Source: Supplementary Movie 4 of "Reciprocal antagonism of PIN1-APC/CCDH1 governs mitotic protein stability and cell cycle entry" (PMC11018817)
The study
The authors study how the prolyl isomerase PIN1 and the ubiquitin ligase APC/C-CDH1 relate to each other in the cell cycle, and test PIN1 and CDK4 inhibitors on breast cancer cells.

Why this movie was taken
It belongs to a set of four live films of MCF-7 human breast cancer cells (DMSO control, palbociclib, Sulfopin, AApin). This one is AApin, a PIN1-inhibiting combination of ATO (arsenic trioxide) and ATRA; the related figure uses 1.5 µM ATO + 15 µM ATRA. Cells express H2B-Turquoise, a constant nuclear marker, and mCherry-Geminin(1-110), a reporter destroyed when APC/C-CDH1 is active, so it is normally low in G0/G1 and high in S/G2. Colours are not stated; green is presumably H2B and red the reporter, with both together looking yellow to orange. Single field, 10X objective, one image every 30 min for about 4 days (195 frames). No clock or scale bar is visible in the frames supplied. Whether any frames precede drug addition is not stated.

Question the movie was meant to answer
How do reporter level, division and survival of individual cells behave over days in AApin?

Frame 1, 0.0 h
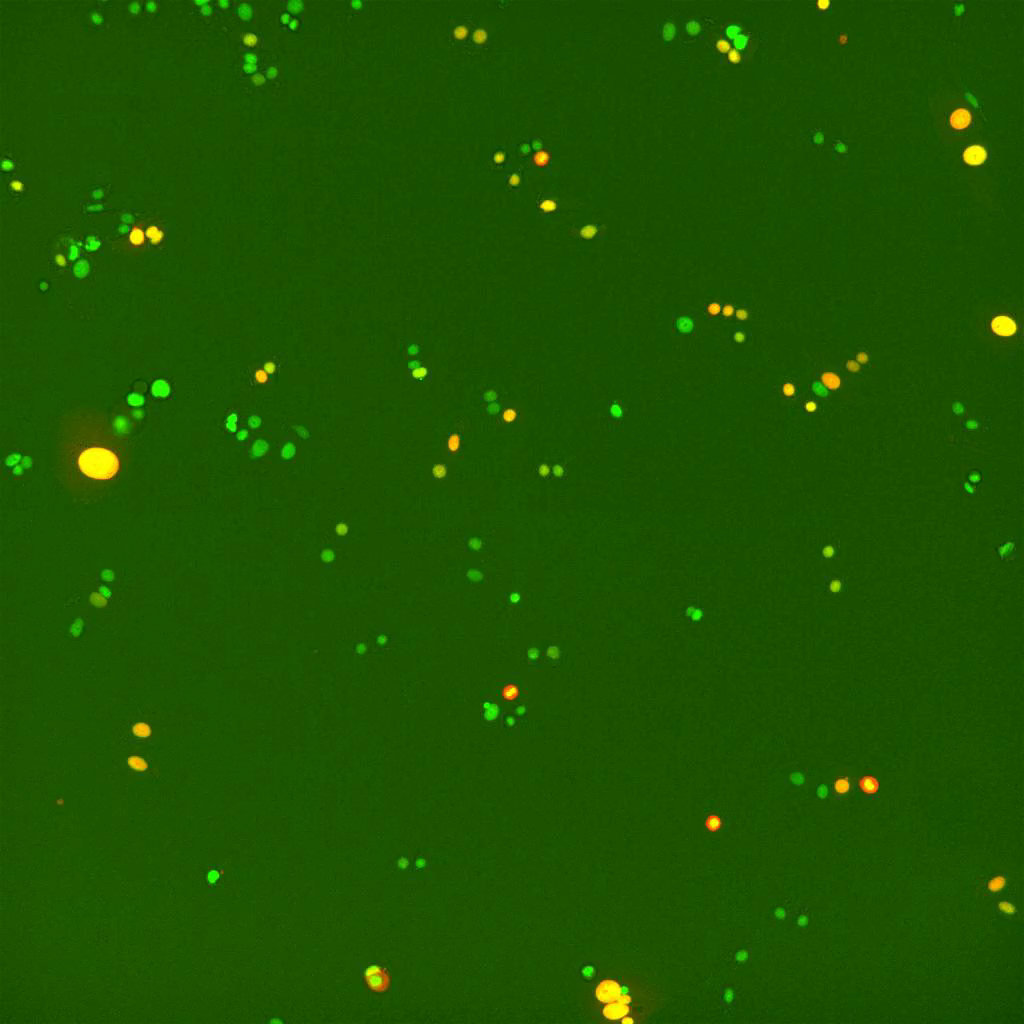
These MCF-7 breast cancer cells are cycling asynchronously, and each reports its APC/C-CDH1 status through its nucleus. H2B-Turquoise marks chromatin in every cell. Normally, APC/C-CDH1 destroys mCherry-Geminin through G1; when CDK activity switches the ligase off near S-phase entry, the reporter builds up until it is destroyed again as mitosis ends. AApin tests this switch: ATO and ATRA are known to bind PIN1 and promote its loss, though both have other targets. If PIN1 helps restrain APC/C-CDH1, treated cells should linger with low reporter and divide less.

At this point the population spans the whole cycle. Many nuclei show H2B alone, often as close, matched pairs that are probably recent sisters in G1, while others carry intermediate to strong Geminin, as expected from S through G2. A few cells are in mitosis before anaphase: Geminin fills the rounded cell around a compact chromatin plate, so the envelope has broken down but the reporter has not yet been destroyed. Some very large, Geminin-rich nuclei, one enormous, are probably polyploid. Several bright, lobed or clumped nuclei may be dying cells, but one frame cannot settle that. This mixture looks like little or no drug response yet, and serves as the baseline.

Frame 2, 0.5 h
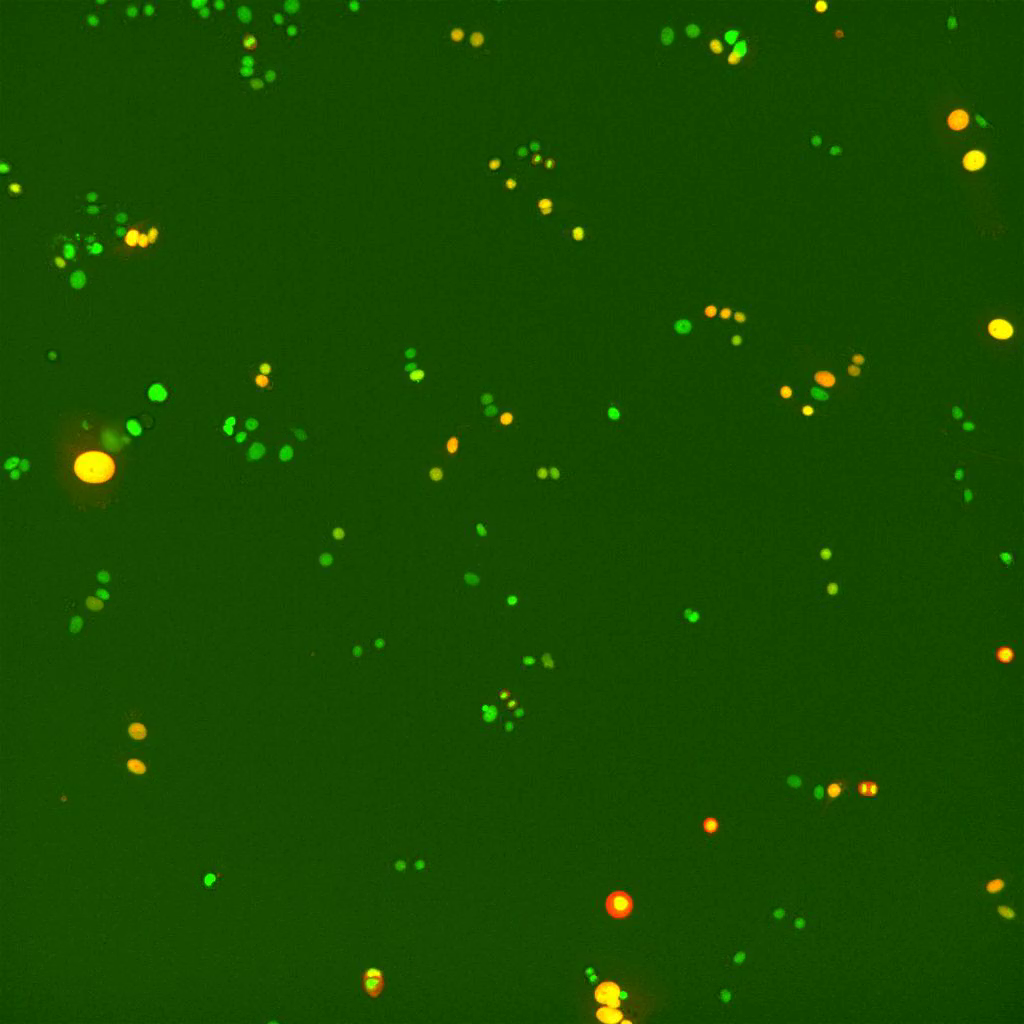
Cells that were already in mitosis are now leaving it, so the spindle checkpoint and the APC/C still work this early. One plate-stage cell has separated its chromatin into two parallel masses while Geminin still fills the shared cell body. This is anaphase, caught before most of the reporter has been destroyed. Two other Geminin-rich cells have each been replaced by a close pair of small, compact chromatin masses with much weaker reporter, as expected of new sisters. APC/C-CDC20 probably starts the exit, with CDH1 taking over as CDK1 activity falls.

Another cell, near the top of the field, now shows reporter surrounding condensed chromatin, so it has newly entered mitosis. One mitotic cell remains before anaphase, and half an hour there is not abnormal.

Two rounded, Geminin-filled cells, one very large, appear where no nucleus was seen before. They probably drifted in, since mitotic cells grip the dish weakly. No drug effect is evident yet.

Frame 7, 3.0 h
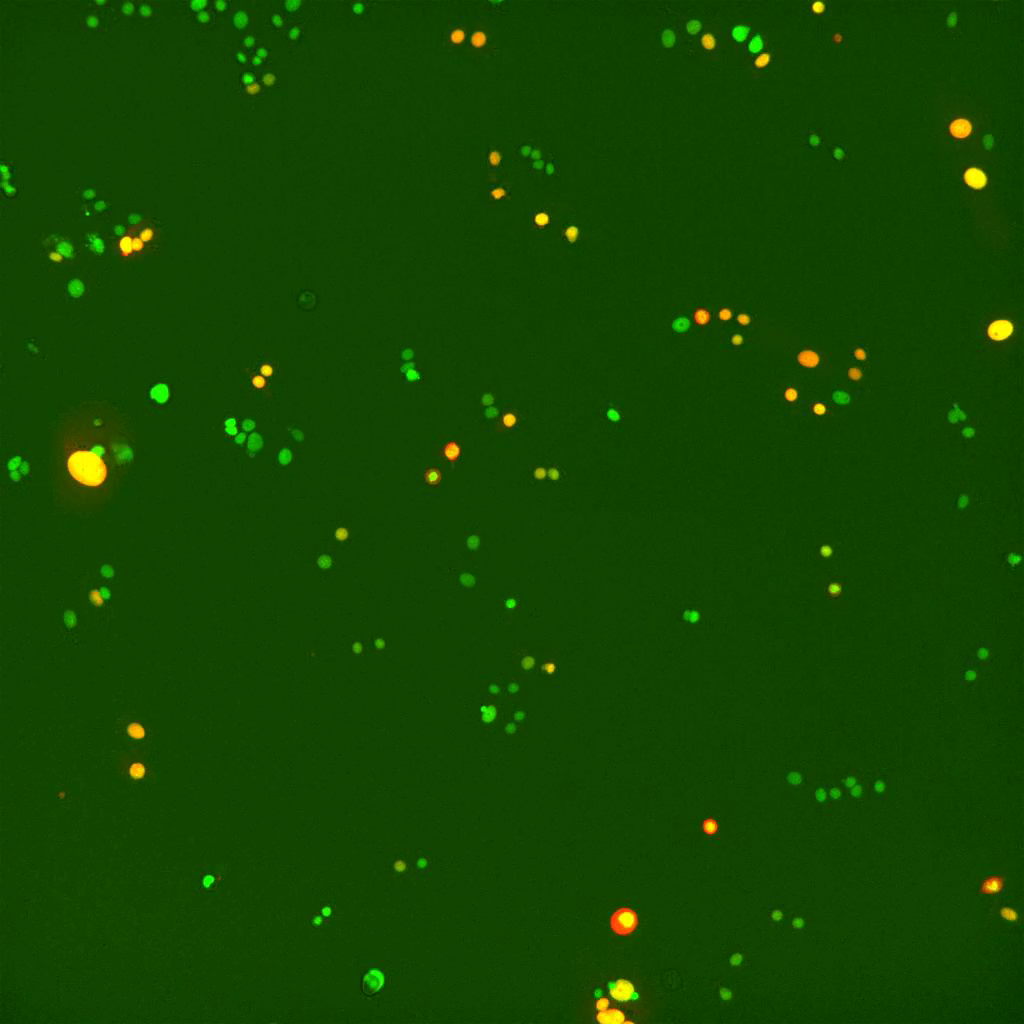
Mitosis is still fast and complete in most cells. The earlier anaphase cell had become two reporter-poor sisters by 1 h, as had the smaller of the two rounded cells that appeared at 0.5 h, at the right edge. The anaphase cell's neighbour, Geminin-rich but still interphase-like at 0.5 h, rounded, divided by 1.5 h and left two sisters without visible reporter. Sisters staying reporter-low suggests APC/C-CDH1 holds Geminin down in early G1, as expected without drug too. Other cells are moving forward: some nuclei, including a pair near the top, have gained reporter, and several cells now show Geminin around condensed chromatin, so mitotic entry continues.

Two rounded cells do not follow. The very large newcomer has kept bright Geminin around compact chromatin for 2.5 h, and a small one lower right of centre has done so since the first frame, consistent with a checkpoint-held mitosis. Arsenic can disturb spindles in other cells, but the small cell was like this from the start and the giant is probably polyploid, so the drug cannot be blamed.

A third rounded cell near the bottom lost Geminin by 1.5 h without producing separated sisters, leaving crescent-shaped chromatin: possibly failed division, or death.

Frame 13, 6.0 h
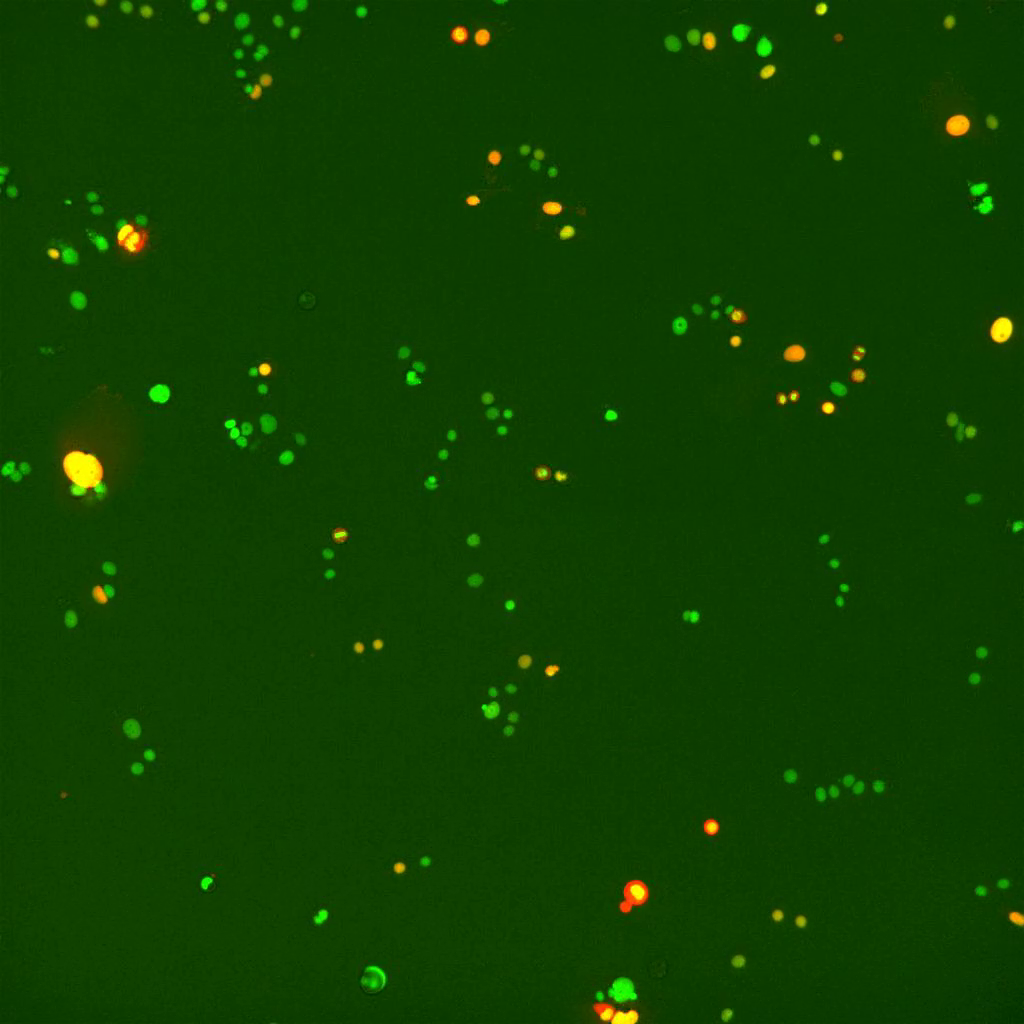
Division still dominates, but two cells have now lost Geminin without dividing. Two neighbours with modest Geminin divided almost together by 4 h, leaving four reporter-poor sisters. Other cells now sit at plate or anaphase stages, and several paired nuclei are gaining reporter, so both S-phase entry and mitosis remain open.

At the lower left, one Geminin-rich cell divided, while its neighbour faded gradually over about two hours from 3.5 h and remains one large, smooth nucleus. That suggests APC/C-CDH1 switched on in G2 and skipped mitosis, as expected if PIN1 restrains it, though p53-driven G2 exit would look similar. So slow a loss, with no rounding in any frame, makes a brief, failed mitosis less likely. A large nucleus beside small chromatin bodies near the bottom also lost reporter undivided.

A large, probably polyploid cell at the upper right entered mitosis around 4.5 h and left irregular chromatin clumps by 5.5 h, suggesting missegregation. The giant mitotic cell still holds Geminin and now extrudes a chromatin-free bleb, perhaps early death.

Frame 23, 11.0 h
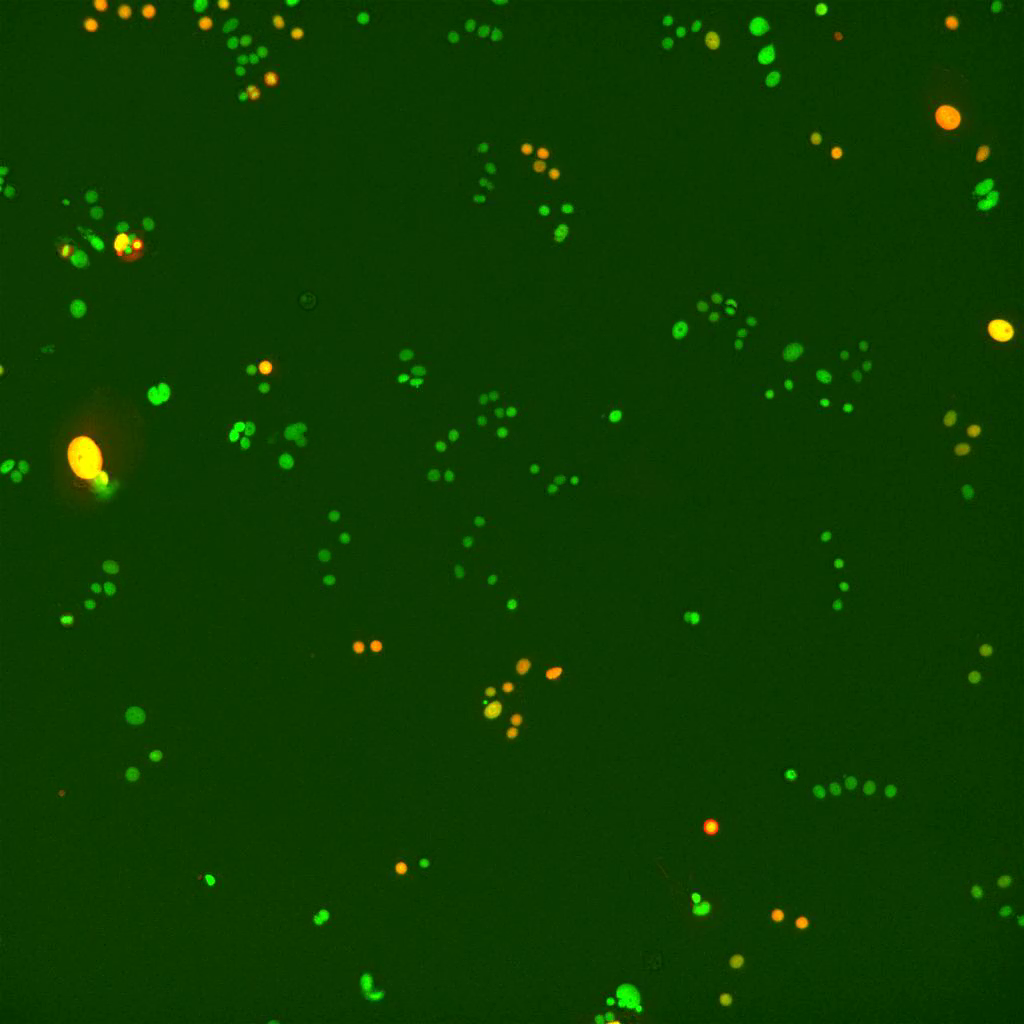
Both ends of the cycle remain open nine hours after divisions began here, while mitotic skipping becomes more convincing. Geminin-rich cells keep dividing: two neighbours at the top edge have become four reporter-poor daughters. S-phase entry also continues, as four clustered small nuclei in the lower centre and the large lobed cell among them gain Geminin together over several hours.

The large Geminin-rich nucleus right of centre instead fades gradually from about 7 h and stays whole. Loss over hours, without rounding or condensation, resembles APC/C-CDH1 activating in G2, which PIN1 inhibition could favour, although p53-driven exit would look alike.

The giant mitotic cell was not dying, as I had suggested: it reabsorbed its bleb, stretched its chromatin apart at 10 h, then lost Geminin, leaving unequal, lobed masses. This is probably delayed exit with missegregation. Its smaller rounded neighbour still holds Geminin.

Two central cells divided around 7.5 h without visible Geminin beforehand, so some cells probably express little reporter, and low signal alone cannot prove G1.

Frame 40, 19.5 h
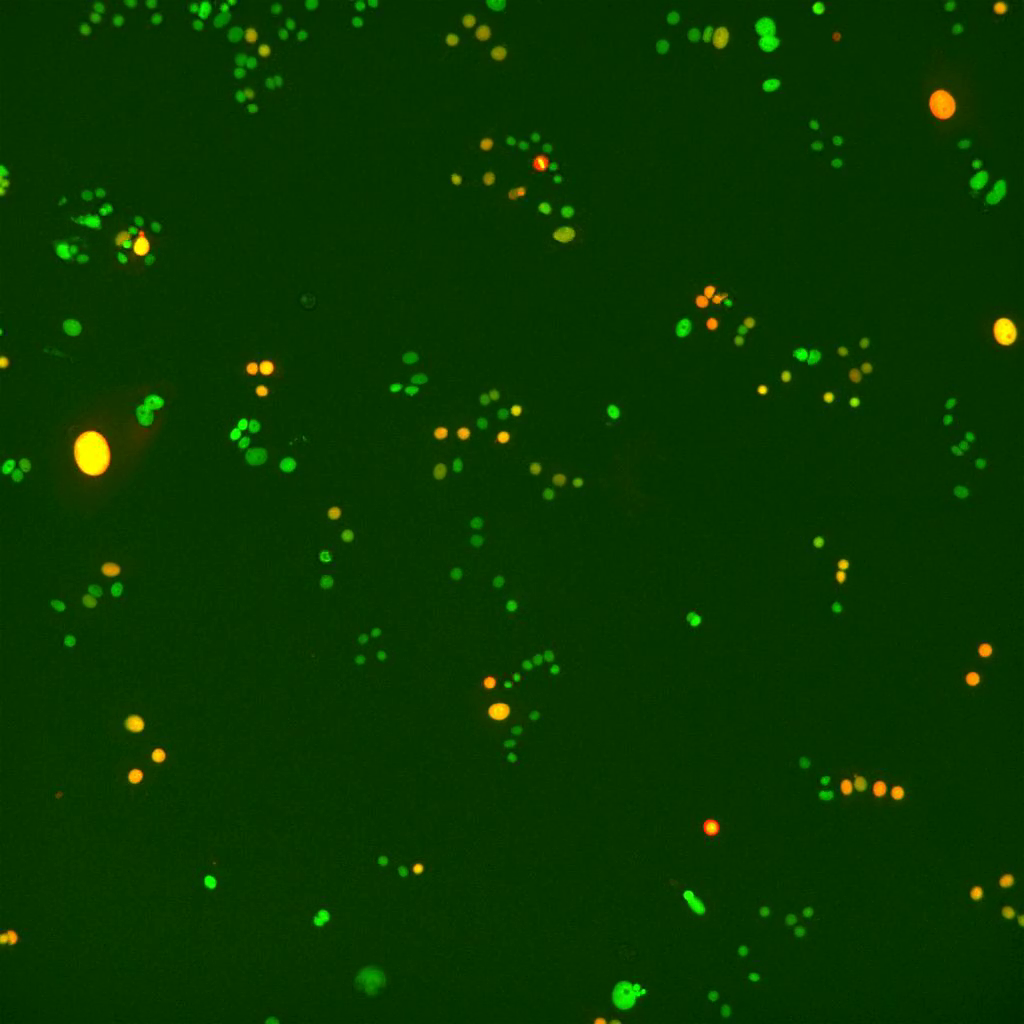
Most cells are still completing cycles, so through 19.5 h AApin has imposed no general G1 block or mitotic failure. All four Geminin-rich cells at the upper-left edge give about eight reporter-poor daughters, and five of the seven in the lower-centre cluster divide, its large lobed cell not among them. Meanwhile, many low-reporter cells, including the row at the lower right, accumulate Geminin over several hours. Their APC/C-CDH1 has evidently switched off, presumably as CDK2 activity rises, letting them enter S phase.

The exceptions are unusual cells. The giant and two other very large nuclei keep Geminin without dividing, suggesting prolonged S/G2. The small rounded cell has held Geminin around compact chromatin since the first frame, so it is probably arrested in mitosis, or already dead.

Near the bottom, the compact, crescent-shaped chromatin breaks into lobes, then becomes one broad, faint, blurred mass from about 16 h. Survival after failed division is possible, but a dying cell lifting out of focus is likelier. The faded nucleus right of centre is still whole: the second nucleus now touching it is a reporter-low neighbour that moved up against it around 14 h. Its Geminin loss therefore remains a good example of skipped mitosis.

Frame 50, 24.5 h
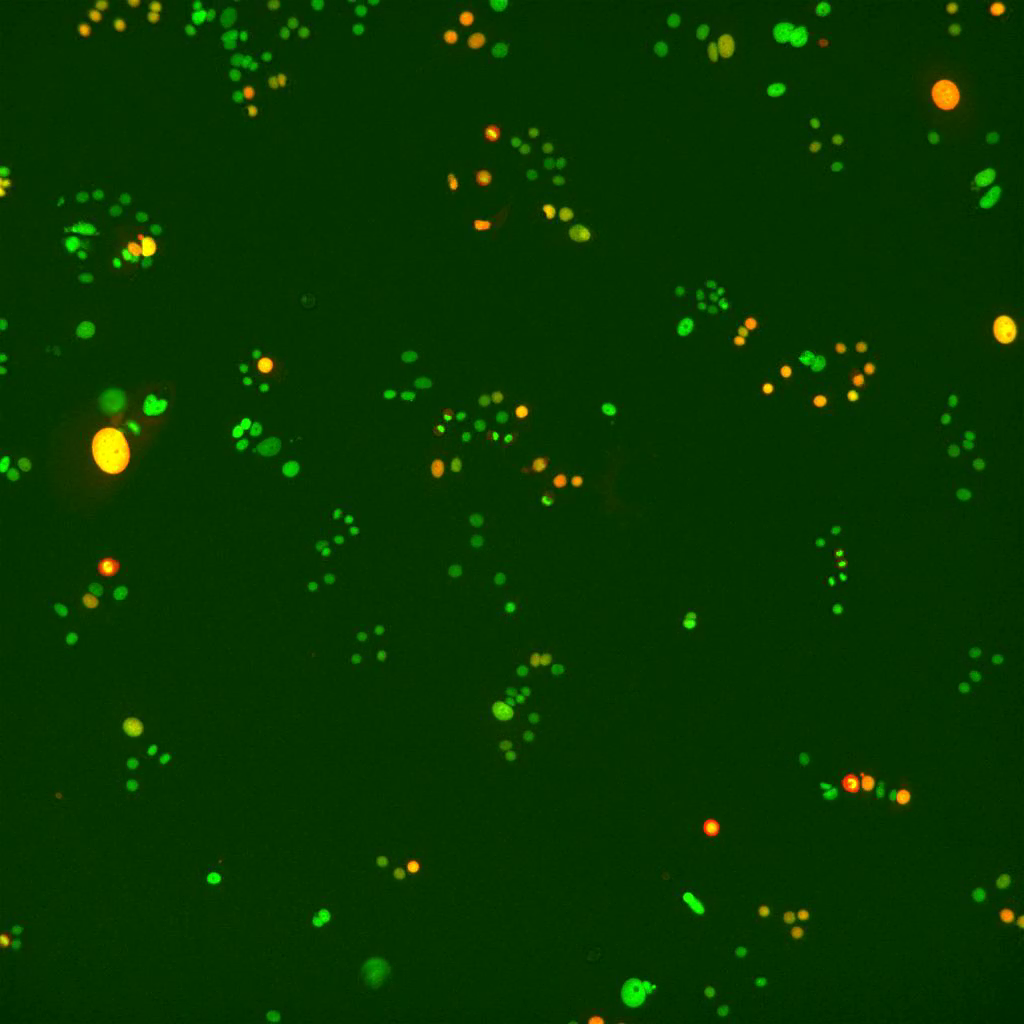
Mitotic skipping is now clearer, alongside normal cycling. At least five Geminin-positive nuclei lose reporter over hours without dividing: the large lobed cell at lower centre, one nucleus at lower left (still fading), one in the top group, and two neighbours at the lower-right edge. Some are ordinary in size, so skipping is not confined to the giants, as I had implied. The lower-left one is the same nucleus that faded at 3.5-5.5 h and later regained reporter, so it is probably endocycling. Reactivated APC/C-CDH1 in S/G2 fits, as PIN1 loss would predict, but p53-driven exit is equally possible.

Meanwhile, the roughly eight upper-left daughters all gain Geminin and presumably enter S phase, and many cells divide promptly, including the tight cluster right of centre. Several central cells are caught finishing mitosis with residual reporter.

A small Geminin-positive body emerges from the giant's flank around 20.5 h, separates by about 22.5 h, then swells and dims as a rounded cell of its own while the giant's nucleus stays smooth. This is probably an overlying, dying cell, although herniation of the giant's nucleus cannot be excluded. The small rounded cell is unchanged.

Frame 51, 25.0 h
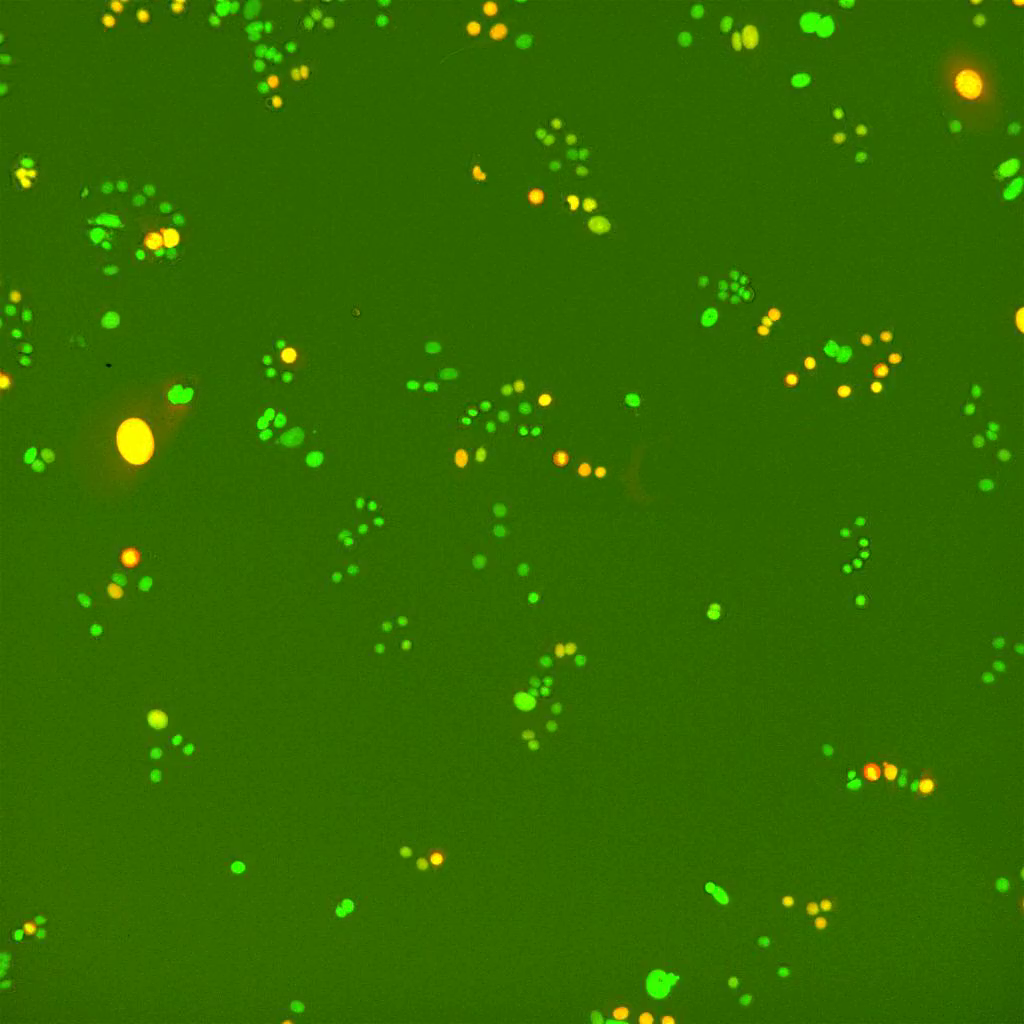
The cells still finish mitosis promptly: three central and right-hand anaphase pairs have destroyed their residual Geminin and become reporter-poor sisters, so APC/C works as before. Other Geminin-rich cells, including one at the left, remain in mitosis.

The larger change is to their surroundings. The whole field jumps together, background fluorescence rises abruptly, and loosely attached cells and debris vanish, including rounded, Geminin-rich cells in the upper centre and the isolated, long-arrested one at lower centre-right. That is detachment, not mitotic exit. The DMSO and Sulfopin films jump and brighten at this same frame, so this was a step applied to every arm, most simply medium or compound addition. Up to now this population had also grown just like the DMSO one, roughly from 140 to 260 nuclei in each. AApin therefore probably arrived now; if so, everything before was untreated baseline, and the earlier skipping was spontaneous, not evidence of PIN1 inhibition.

The pale chromatin beside the giant has gone with the other loose material while the giant's nucleus stays intact, as expected of an overlying dying cell.

